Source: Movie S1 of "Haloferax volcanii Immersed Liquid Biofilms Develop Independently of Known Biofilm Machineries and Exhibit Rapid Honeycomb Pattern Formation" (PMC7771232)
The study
The authors pour stationary-phase liquid cultures of H. volcanii, a salt-loving archaeon, into plastic petri dishes and leave them standing, so that a biofilm forms within the liquid, close to the bottom of the dish. They compare wild type with mutants and vary the conditions around the dish.

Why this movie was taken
It is part of the basic description of the wild-type biofilm (strain H53). The culture stood for about 18 h at 45°C, then the dish lid was taken off. One panel shows the whole open dish, 10 cm across, by ordinary colour photography against a blue background. There is no stain or fluorescent marker; the pink-orange colour is that of the cells, whose main carotenoids are bacterioruberins. The recording begins 2 s after lid removal and plays at real speed; the printed clock runs from 00:00 to 01:38 min. Scale bar 10 mm. The stated frame rate differs between caption (150 per second) and methods (60 per second).

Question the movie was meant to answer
Does the appearance or arrangement of the biofilm change after the lid is removed, and if so when, where and how?

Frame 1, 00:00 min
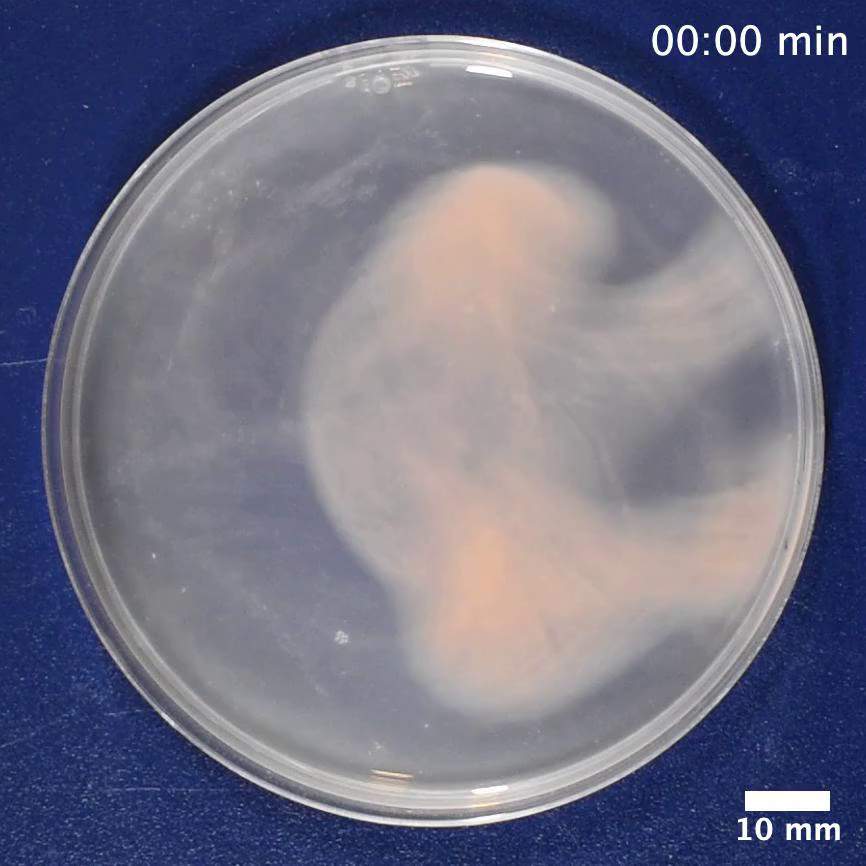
The system is a dense population of *Haloferax volcanii*, a salt-loving archaeon, left standing for about 18 h so that its cells gather into a biofilm suspended in the liquid near the dish bottom. The cells carry bacterioruberins, membrane carotenoids that help protect them against light and oxidative damage, so pigment depth serves as a rough map of how many cells lie along each line of sight. In other work, this species makes surface-attached biofilms using type IV pili and swims with archaella; whether either matters here cannot be read from this movie. Taking off the lid exposes the liquid to room air, probably changing evaporation, surface temperature and gas exchange all at once, and the test is whether the cells rearrange.

At 2 s after opening, the biofilm probably still shows close to its undisturbed layout. Cells are unevenly distributed: two densely pigmented lobes are joined by a thinner veil, and two arms reach one side wall, while the opposite half holds only faint wisps. Soft margins and streaks along the arms suggest loosely held material drawn out by slow liquid movement, perhaps during standing or handling, rather than a firmly anchored film. The cells show no regular, repeating pattern yet.

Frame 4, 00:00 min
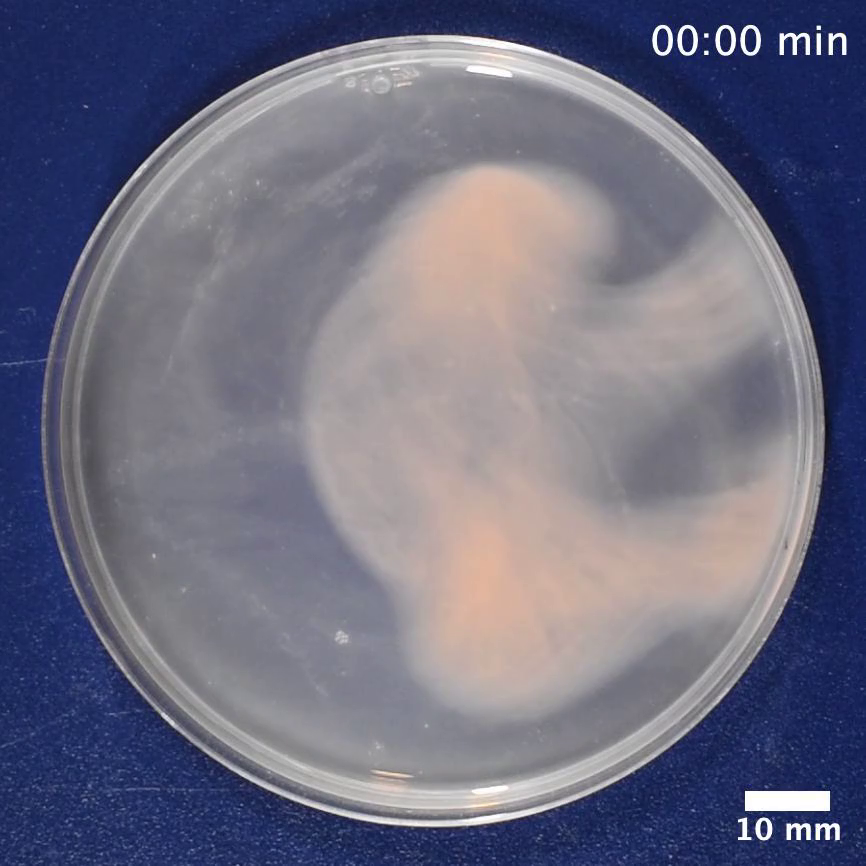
The biofilm has not visibly rearranged. With the clock still reading 00:00, less than a second has passed. Both dense lobes, the thin veil between them and the two arms reaching the side wall keep their outlines, and the faint wisps in the sparse half have stayed put. The slightly crisper streaks match a small overall change in image sharpness, so they are not evidence that cells have gathered into strands.

Lifting the lid therefore did not leave the liquid moving fast enough to carry the cells visibly over this interval, making this a fair baseline for later change. The interval is too short to rule out a response: cooling or evaporation at the surface would probably need longer to set up flow reaching cells near the dish bottom, and individual swimming cells could not shift millimetre-scale masses in under a second.

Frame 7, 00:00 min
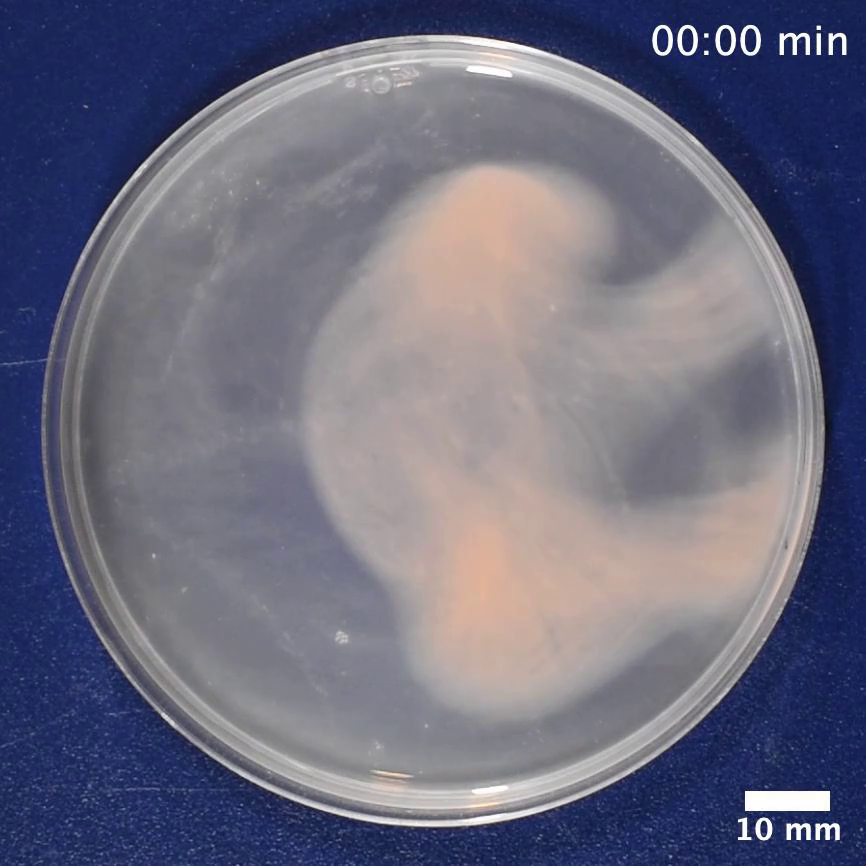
The biofilm is still holding its starting arrangement, with the clock not yet past 00:00. Both dense lobes, the hooked margin of one of them, and the arms to the side wall keep their positions. Slight differences in pigment texture inside the lobe and the thin veil do not shift any margin and are no larger than frame-to-frame image variation, so they are not evidence that cells are gathering or dispersing.

The steady outlines show that no residual swirl from opening the dish is visibly carrying the cells. The faint mottling in the veil was already present, so it probably reflects uneven cell density left from standing rather than a response to air. Any response to lid removal has either not begun or is still too small to see at this scale.

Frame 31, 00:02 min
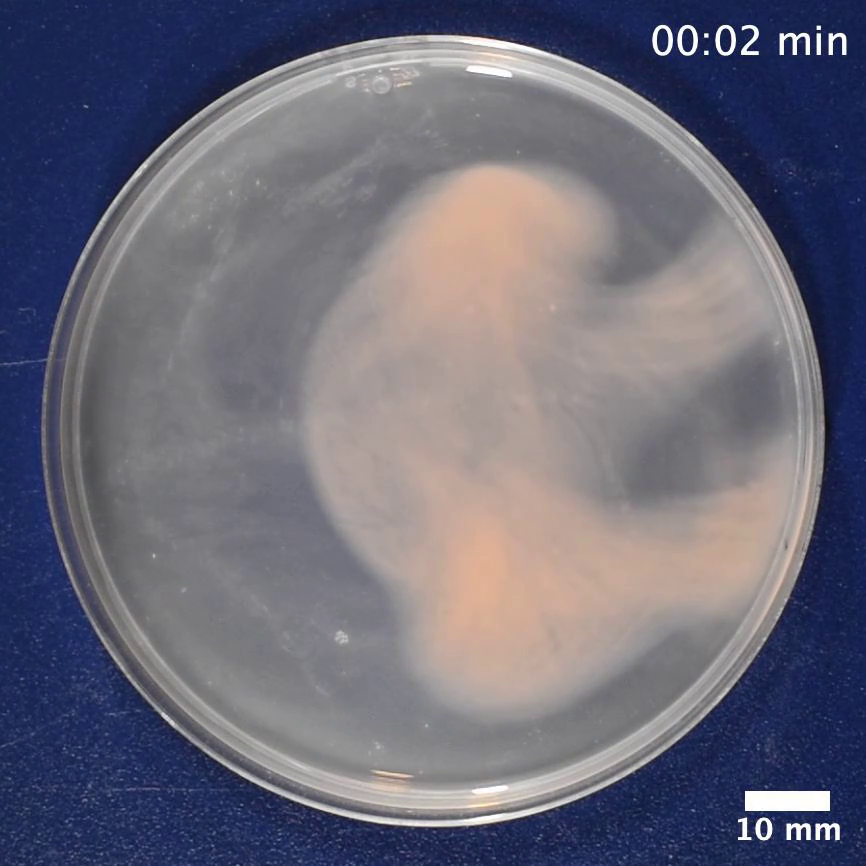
The biofilm still holds its layout about 4 s after the lid came off (clock 00:02). Both dense lobes, the hooked margin, the arms to the side wall and the cell-poor gap between those arms keep their outlines, and the fine strand at the edge of the veil has not bent or drifted. The cells look slightly warmer in tone, but the nearly cell-free liquid shifts the same way, so this is probably camera colour adjustment rather than new bacterioruberin or denser packing; making pigment would in any case take far longer than two seconds.

With no margin or strand displaced, any flow at the depth of the cells is still too slow to see at this scale. Evaporation and cooling may already have begun at the exposed surface, but that is a guess: nothing here shows that the change has reached the cells below.

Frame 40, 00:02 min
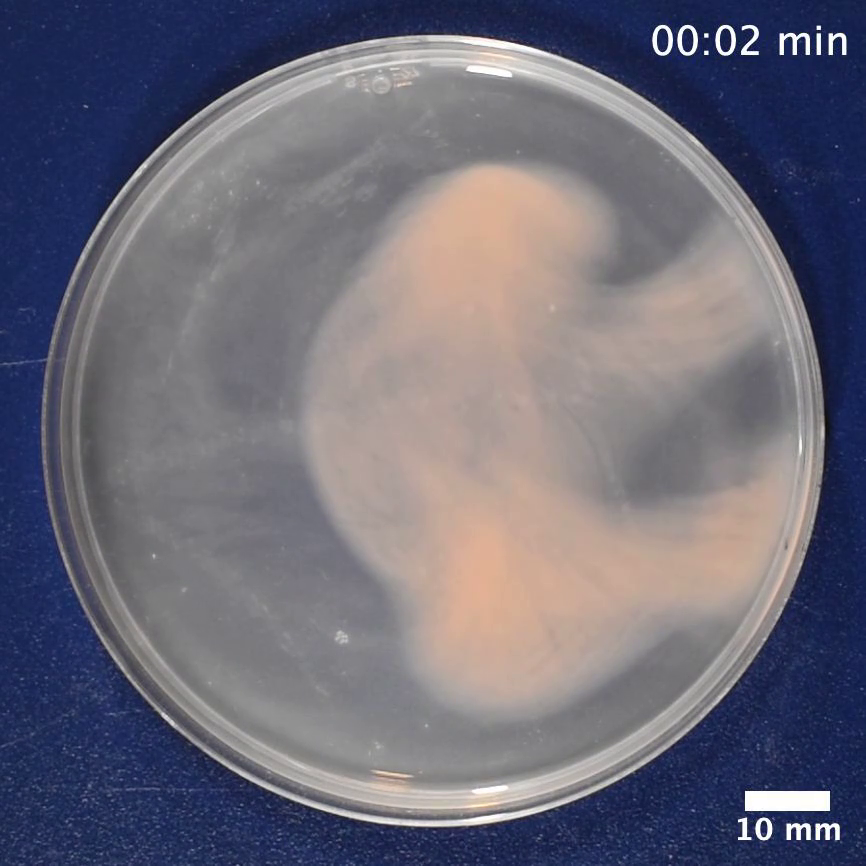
The biofilm has still not visibly rearranged, with the clock at 00:02, about 4 s after opening. Both lobes, the hooked margin, the side-wall arms and the cell-poor gap keep their positions, and the fine strand at the veil's edge has neither bent nor drifted. Thin dark lines in the lobe farther from the hook stand out slightly better, but they were faintly present before and no cell mass beside them has moved, so they are not evidence that cells are gathering into strands. The veil now looks a little greyer, which fits the earlier view that small tone shifts come from the camera rather than from bacterioruberin or cell density.

The cells therefore remain in the layout left by standing. If the opened surface is already cooling or losing water, any resulting flow has probably not yet grown strong enough at their depth to displace them visibly.

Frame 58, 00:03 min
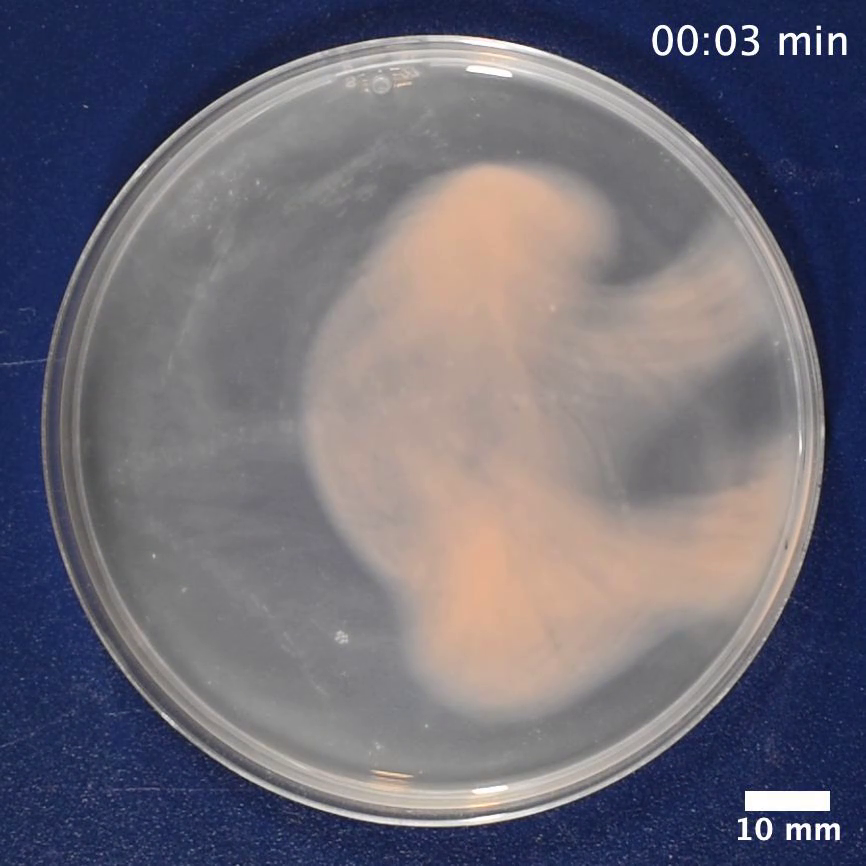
The biofilm is still in the layout left by standing, with the clock at 00:03, about 5 s after opening. The lobes, hooked margin, side-wall arms and the cell-poor gap keep their places, and the fine strand along the veil's edge has not bent. The streaks in the arms and the mottling in the veil look a little more distinct, but they lie where they were before and vary this much from moment to moment, so the cells have not measurably regrouped.

The strand and the soft veil margin look like some of the least tightly held material here, so they would probably be among the first to show a current; their stillness argues against any appreciable sideways flow at their depth. A slow vertical movement of cells would be harder to see from above, and so cannot be excluded. If cooling or water loss at the surface is building up, its effect on the cells remains undetectable.

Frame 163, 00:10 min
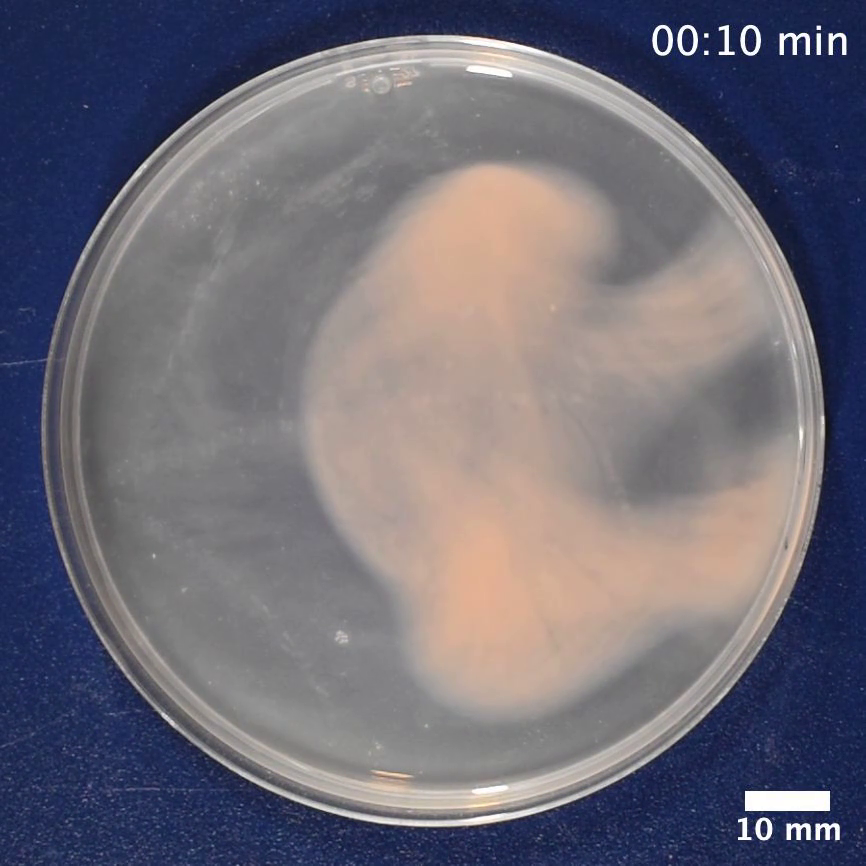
The biofilm still holds the layout left by standing, about 12 s after opening. Both lobes, the hooked margin, the fine strand and the arms keep their places. The thin band of cells that bridges the cell-poor gap near the side wall was there from the start and has neither thickened nor moved, and the small notches in the denser arm's border beside it are likewise old features. The veil's mottling has not gained contrast, and the slight greying of tone is shared by the nearly cell-free liquid, so it does not report a change in cell density.

Nothing yet shows that flow has reached the cells. Cooling and water loss at the open surface would begin at once, but the layer of denser brine they create must probably thicken before it becomes heavy enough to sink, so a quiet interval of many seconds is what a surface-driven response would predict. It also argues against a jolt from lifting the lid, which should have disturbed loosely held cells immediately. The cells form no repeating pattern.

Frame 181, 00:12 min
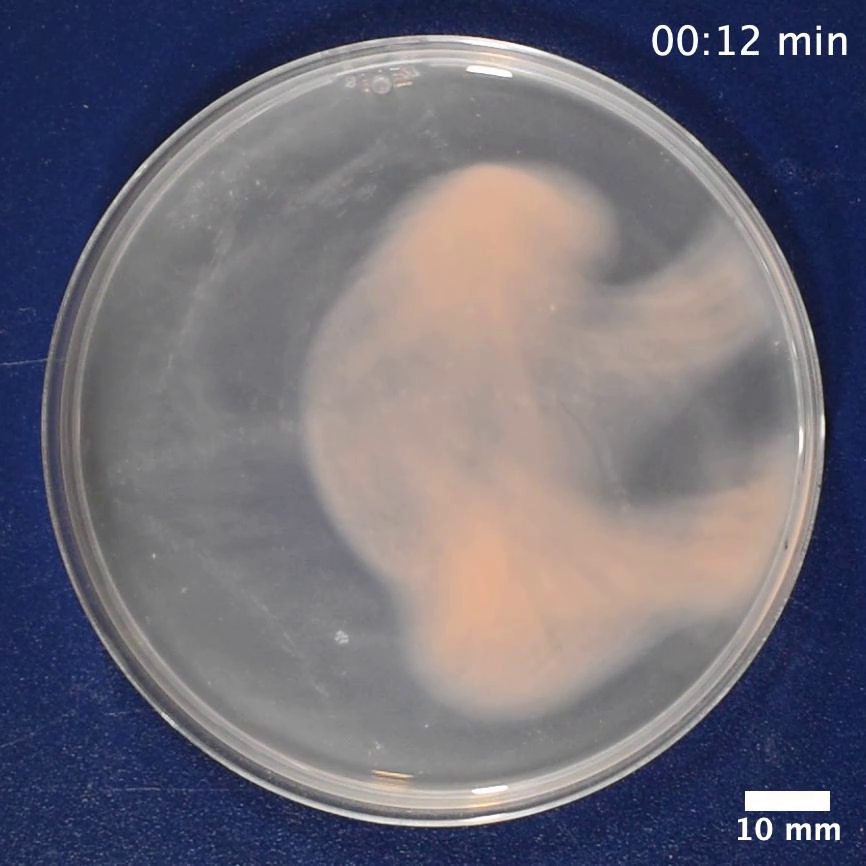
The biofilm did not visibly rearrange over these two seconds, about 14 s after opening. The cell bridge across the gap between the side-wall arms and the uneven border of the denser arm are unchanged parts of the starting layout, and the cells in the lobes, veil and sparse wisps have not gathered or thinned anywhere.

Both lobes, the hooked margin and the fine strand beside the gap hold their positions, so the biofilm is not being swept sideways. If cooling or evaporation is building a dense surface layer, that layer has probably not yet become unstable, or its sinking liquid has not reached the depth of the cells; neither can be seen from above. No repeating pattern has formed.

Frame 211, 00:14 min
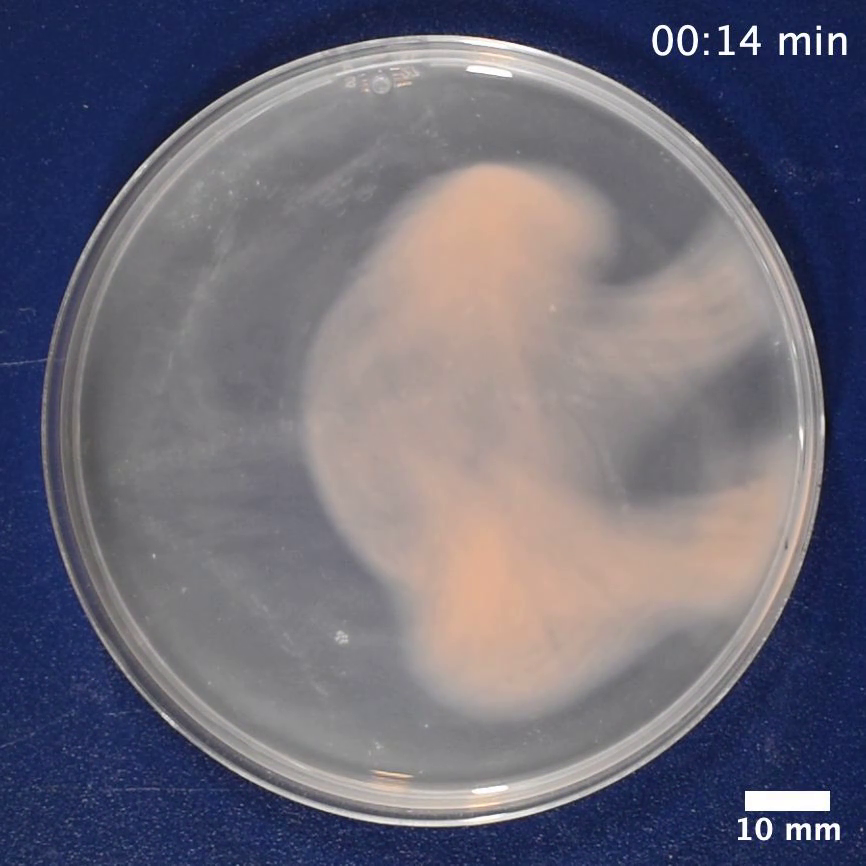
The biofilm still has not visibly rearranged about 16 s after opening. The cell bridge across the gap, with a darker pocket on either side, looks as it did at the start, and both lobes, the hooked margin and the fine strand stay in place, so the cells are neither clearing locally nor being carried sideways together.

If cooling or evaporation is making the surface liquid denser, sinking would probably start in scattered spots, and liquid still falling above the biofilm would leave no mark until it reached the pigmented cells. The stillness therefore limits when flow arrives at the cells, not when it begins higher up. That remains a guess: no repeating pattern yet points to convection.

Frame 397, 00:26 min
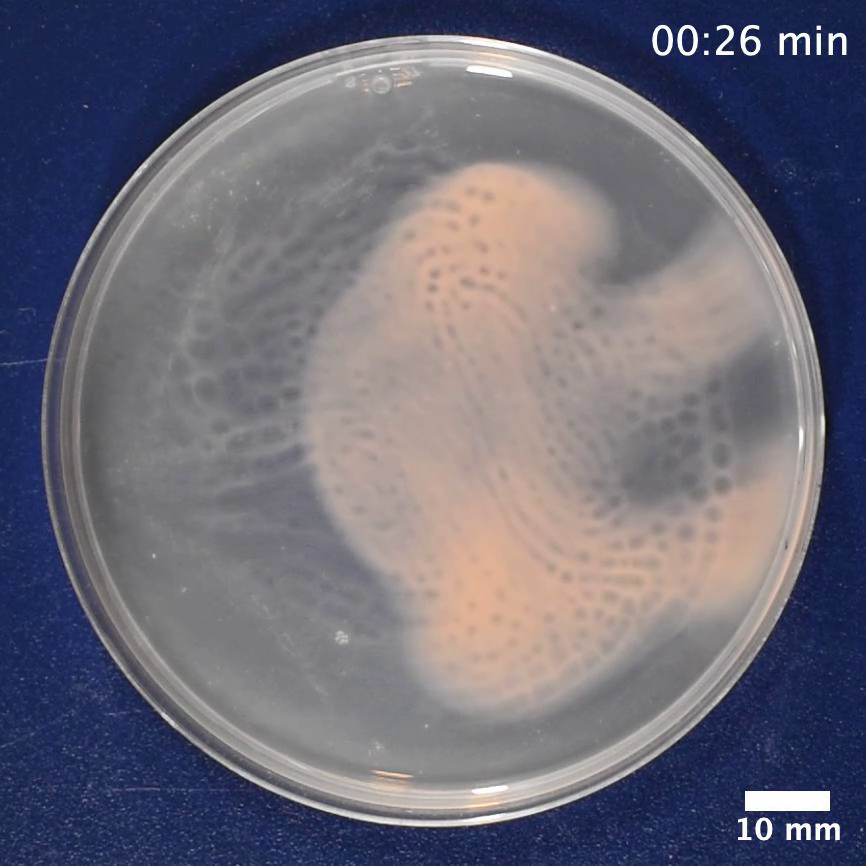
The biofilm is now reorganising into a repeating pattern: cells are being cleared from small spots and left in the walls between them. The first faint clearings open at about 00:19-00:21 (21-23 s after opening) where cells are thin, among the sparse wisps and in the band of cells crossing the gap, and reach the hooked lobe and the arm beside the gap by 00:22. They multiply quickly. By 00:26 the sparse wisps have become a net, and clearings fill the gap's surroundings, the inner hooked lobe and much of the other lobe, while the central veil, the hook's outer part and both side-wall ends are still nearly smooth. The spots are roughly 1 mm wide and about 2 mm apart. Many line up along older streaks, and the outer margins hardly move, pointing to local rearrangement.

Swimming is too slow: motile *Haloferax volcanii* average about 2 µm/s (PMC13464002), and cells lose motility toward stationary phase (PMC11588486). More probably, evaporation and cooling make surface brine denser, and sinking plumes push cells aside. The long quiet delay fits this, though vertical flow is not seen directly. Thin regions may show it first simply because fewer cells have to be moved.

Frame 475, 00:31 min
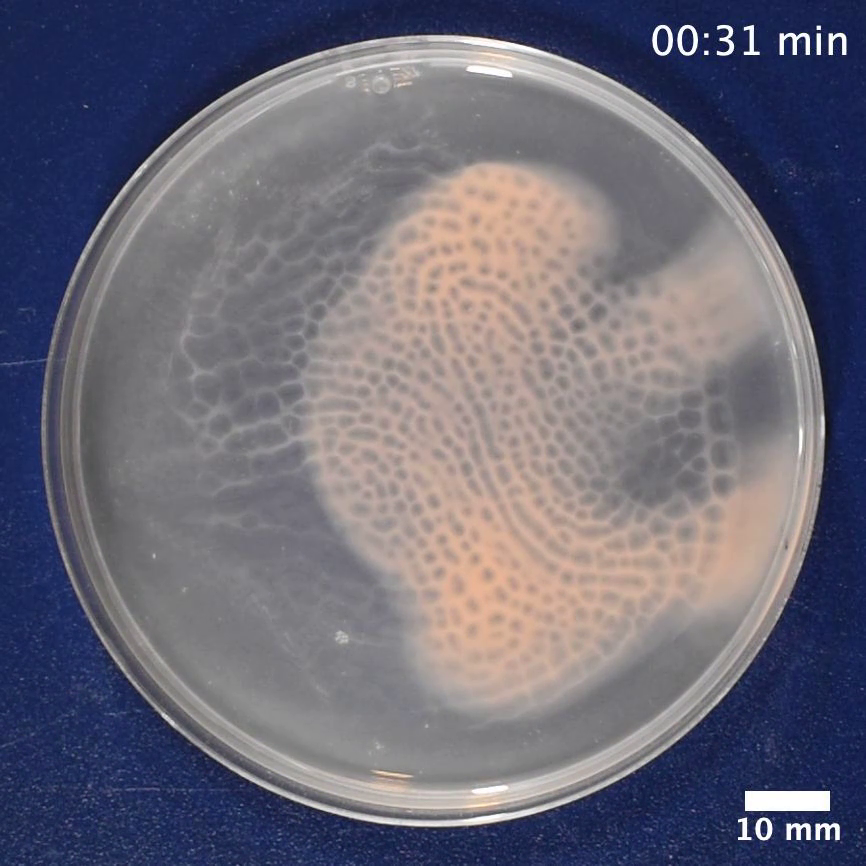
The biofilm completes its honeycomb across most of its area by 00:31, about 33 s after opening. The central veil and much of the hooked lobe's outer part fill with clear spots only now, bringing the total to roughly 900 clearings about 2 mm apart. Older spots stay in place while deepening. Around the cell-poor gap and in the sparse half, neighbouring clearings now meet, squeezing cells into thin walls around polygons; along the veil's curve, cells instead border long, parallel furrows. Both arms remain smoother near the side wall.

This fits sinking surface liquid that spreads at the cells' depth, sweeping them outward until neighbouring flows meet. In both lobes and the gap, the new pattern tends to run along the streaks present before opening, so older structure probably helped to align the plumes; weak shear could add to it. In classic bioconvection, swimmers gather near the surface and sink in cell-rich plumes (PMC12806025); these cell-poor centres do not readily suggest that. Because the outer margins barely move, cells are probably being redistributed locally, not lost.

